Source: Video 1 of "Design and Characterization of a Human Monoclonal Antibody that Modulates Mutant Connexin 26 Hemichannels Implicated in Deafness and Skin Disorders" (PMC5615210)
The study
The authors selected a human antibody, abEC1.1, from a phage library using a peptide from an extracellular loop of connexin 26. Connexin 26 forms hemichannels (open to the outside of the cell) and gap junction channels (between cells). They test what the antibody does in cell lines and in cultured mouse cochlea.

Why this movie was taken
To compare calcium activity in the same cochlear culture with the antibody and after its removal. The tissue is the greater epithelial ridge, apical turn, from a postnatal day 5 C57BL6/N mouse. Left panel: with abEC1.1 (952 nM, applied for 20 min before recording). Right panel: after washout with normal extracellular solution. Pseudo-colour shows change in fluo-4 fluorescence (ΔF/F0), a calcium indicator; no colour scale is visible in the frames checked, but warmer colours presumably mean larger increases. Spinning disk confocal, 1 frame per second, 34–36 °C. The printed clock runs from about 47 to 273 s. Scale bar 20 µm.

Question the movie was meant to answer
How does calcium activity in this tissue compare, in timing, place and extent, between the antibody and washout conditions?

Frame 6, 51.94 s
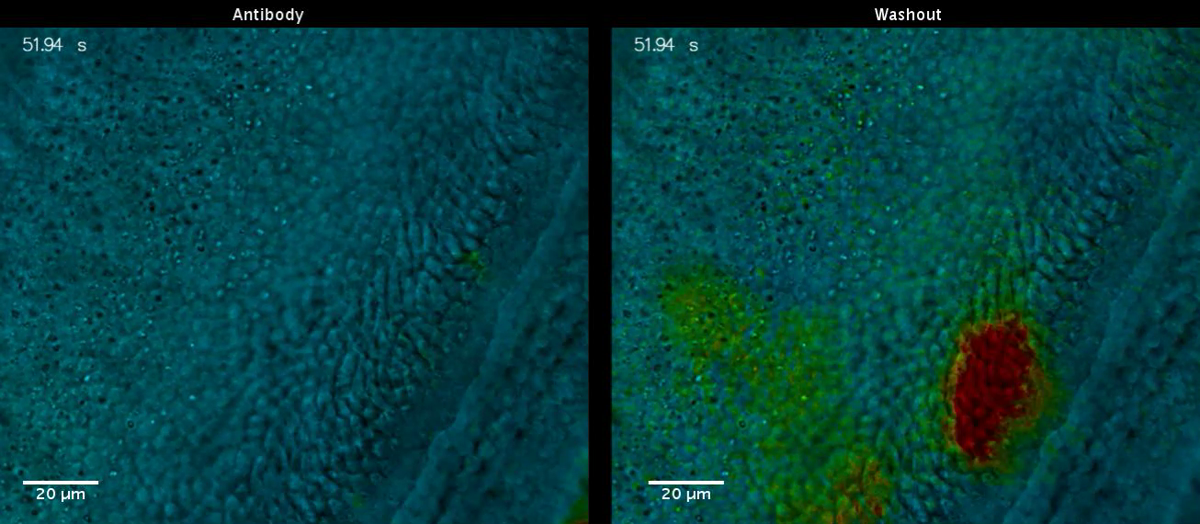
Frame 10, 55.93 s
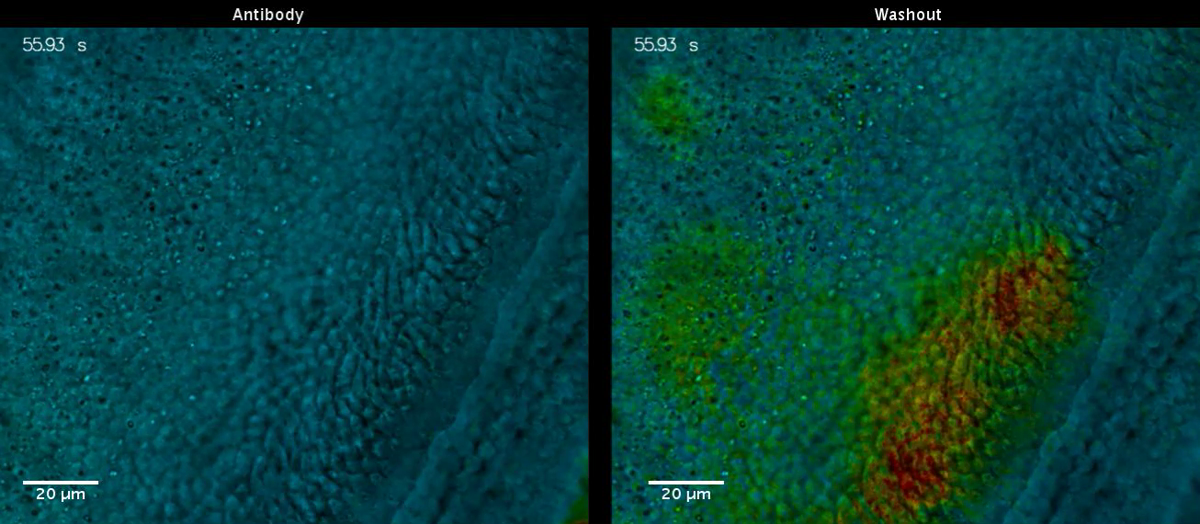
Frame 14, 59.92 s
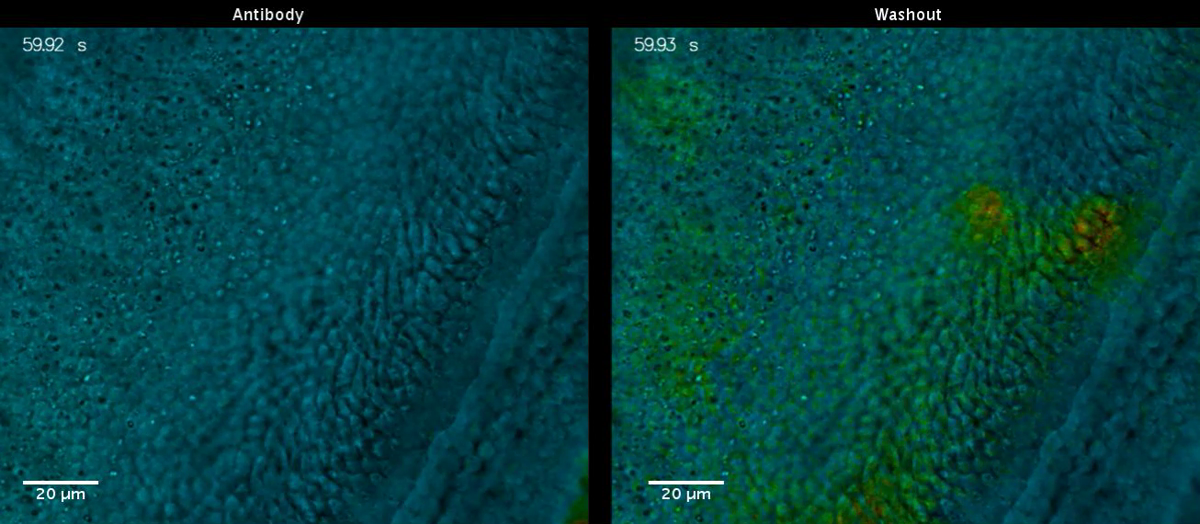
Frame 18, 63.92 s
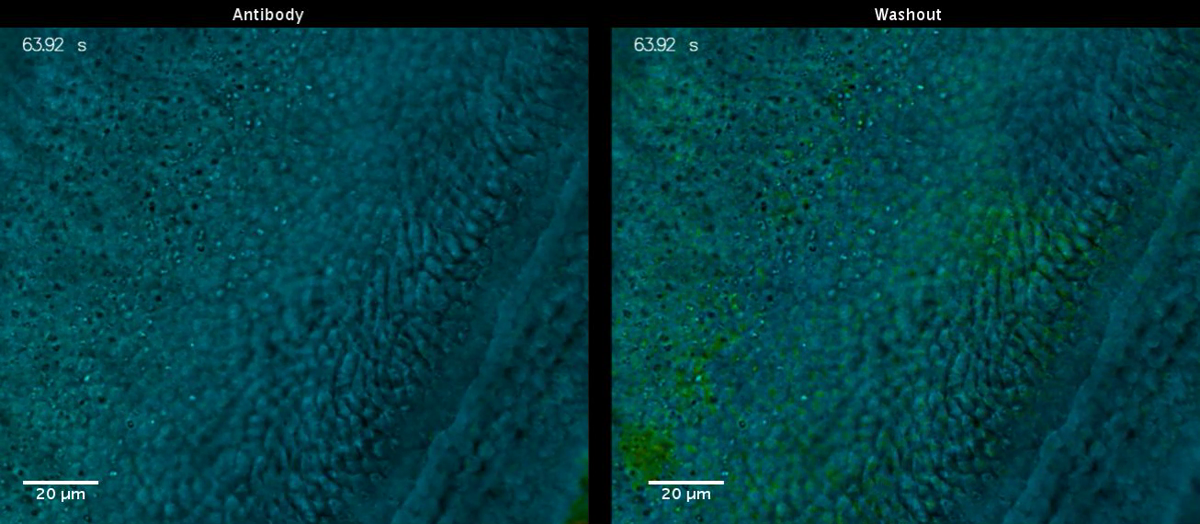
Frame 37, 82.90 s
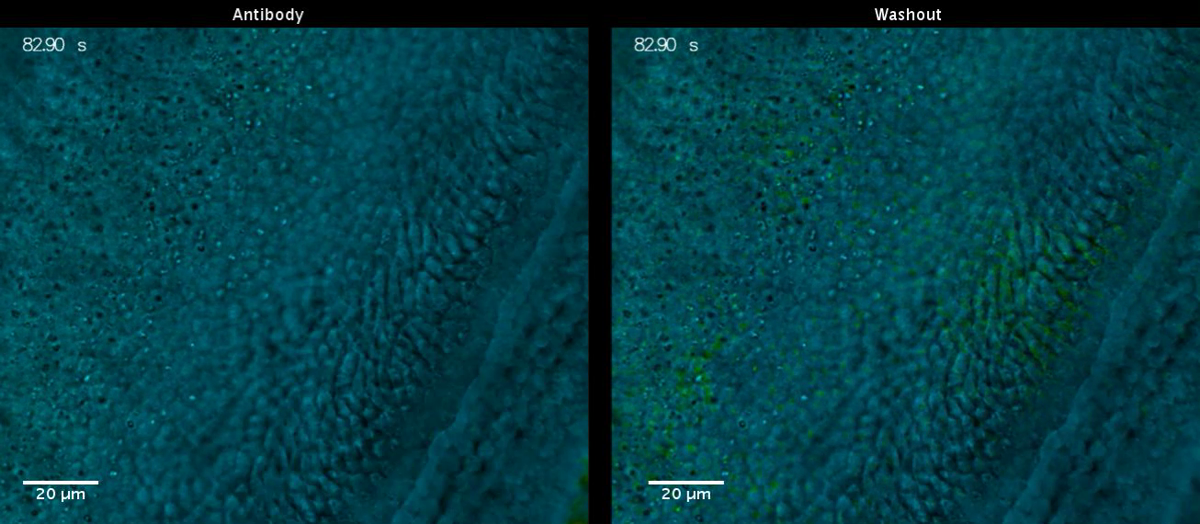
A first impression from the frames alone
Antibody-resistant responses arise at the same places as washout responses. Seen: if the two fields are registered, as the matching furrow suggests, the antibody response near 168-170 s overlies the ground of the washout responses at 84 and 149 s. The antibody response at 204 s, and probably part of the one near 257-260 s, overlies ground active after washout near 117, 159, 164 and 190 s. By eye the centres agree to about 10 µm. Inference: the antibody may leave a fixed map of initiating sites intact and mainly reduce how often and how far they recruit neighbours. Such sites could have more hemichannels, a higher resting IP3 level or another ATP release route. The notes say initiation survives at several sites, but not that the sites match between conditions.

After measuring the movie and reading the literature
Leftover calcium responses overlap washout activity by chance
In one cultured mouse cochlea, the few calcium responses left under a connexin-blocking antibody lie mostly on ground that is active after washout, but the 5 to 7 usable responses started no closer to washout starting points than random spots in the same strip, so a preserved cell-scale map of starting sites is not supported.

Before hearing begins, supporting cells in the cochlea's greater epithelial ridge release ATP and make spreading calcium waves. The antibody abEC1.1 blocks connexin hemichannels, one proposed route for that ATP. The first reader noticed that responses left under antibody sit where responses appear after washout, and suggested a fixed map of starting sites that the antibody leaves intact. What would test the cause, staining the filmed tissue, cannot be run. Figure 4 labels similar cultures, not this one.

The overlap can be measured. I found 7 antibody onsets and 53 washout onsets at the main threshold. Three of three main antibody footprints in the furrow-side strip lie wholly on ground active after washout. But the stated agreement of about 10 um holds clearly for only one of the three named events: distances are 10.9, 2.8 and 19.2 um. One of five large antibody blobs, at 72 s, lies mostly off washout ground.

The panels cannot be aligned from the tissue picture, which does not change during calcium events and is probably one shared image. Calcium texture gave an offset of about 3.4 um in three of five regions; there, washout halves agreed within one pixel. Two regions failed, and a weaker noise-based test pointed to zero, so I report both alignments.

Overlap alone means little, because washout activity covers the whole strip. After correction, antibody onsets are no closer to washout onsets than random strip points are: 9.1 um against 6.0 um (5 onsets) and 7.3 against 6.1 um (7 onsets), p = 0.98 and 0.82. Without correction, p = 0.98 and 0.67. Sites shared to within 2 um would have been detected at least 99% of the time, and within 3 um 79-91%. In favour of the map, three of seven low-threshold onsets lie within 5 um of a washout onset, but random points do as well on average.

Broad zones are a different matter. Antibody onsets show no preference for washout-dense ground at 10-15 um (p = 0.72-0.94), but with so few events that test has only 24-33% power. Washout onsets showed no repeat-site preference either.

I therefore judge chance overlap in a shared active strip most likely. That many cells there can start an event is inference. That events become rarer and smaller is the paper's own result, and its Figure 3A already plots the overlap. The nearest opened study calls ATP release stochastic and finds events over a smaller area without connexin 26. All this concerns one culture; no other movie of the paper records calcium.

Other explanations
1. Fixed cell-scale map of starting sites kept under antibody (about 5%). For: 3 of 7 in-strip onsets at the low threshold lie 2.6-4.8 um from a washout onset after correction; the 203 s onset was 2.8 um from the 164 s site before correction. Against: 0 of 5 at the higher threshold lie within 6 um; no excess over random in tests with 79-100% power for 1-3 um jitter.
2. Broad excitable zones of 10 um or more (about 13%). For: low power leaves them open (24-33%). Against: antibody onsets lean away from, not toward, washout-dense ground (p = 0.72-0.94 at 10-15 um); footprints p = 0.46. Preference for the strip itself (5 of 7 onsets; the strip is 27% of the field) is compatible with ordinary tissue behaviour.
3. Misaligned fields hide a true match (about 2%). The offset was estimated from only 3 of 5 regions, at lower correlation than controls. Against: correcting it gives no match, and 1 of 81 trial shifts fell below 0.05, at one threshold and at the search edge.
4. Display artefact (very low). Antibody noise is 0.0003 dF/F0 after smoothing, event peaks 0.034-0.056.

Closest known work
Nearest: PMC10298803 (passages opened). It calls ATP release from single inner supporting cells stochastic and spontaneous, and after connexin 26 loss finds events at the same frequency over a slightly smaller area. Same: residual events with smaller spread. Differs: genetic loss, no within-tissue site comparison, and frequency unchanged, whereas the antibody lowers it. What is left as new here: only a negative within-tissue site test in one movie.
PMC5615210 (source; passages and Figures 3-5 opened): same data; frequency and area, not site matching.
PMC13402436 (passages opened): argues many waves are timed to a 'lightning' event and describes 'hotspot' waves. This partly goes against purely random starts, but concerns timing, not a fixed map.
PMC3408374 (passages opened): review; purinergic, gap junction and hemichannel blockers reduce transient frequency.
PMC6262317 (passages opened): waves initiate in Kolliker's organ supporting cells; no repeat-site test in the passages read.
PMC8871368 (passages opened): TMEM16A amplifies local transients into spreading waves; different target.
PMC13237392 and PMC7015667 (passages opened): hemichannels as the likely ATP route and P2RY1 as the receptor; no site-map comparison in the passages read.

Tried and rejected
Registration on the printed structural image: not a test, because the underlay does not change during events and is probably one shared image.
Registration on temporal noise maps after regressing out the underlay: weak peak at zero shift (r 0.25 and 0.12), which goes against the 3.4 um offset but may still follow the underlay; not used.
Single-frame calcium texture between panels: no agreed peak, whereas washout-to-washout pairs peaked at or next to zero with r = 0.37-0.79. Averaging over active frames gave the 3.4 um offset in 3 of 5 regions; the top and off-strip regions failed. An early-late split of the 168 s antibody event peaked at 0 but weakly, r = 0.22.
Search for a shift that rescues the match: 1 of 81 below 0.05, at one threshold only.
Reader's named events alone: p = 0.16.
Broad-zone density test at 5, 10 and 15 um: no preference, power 24-61%.

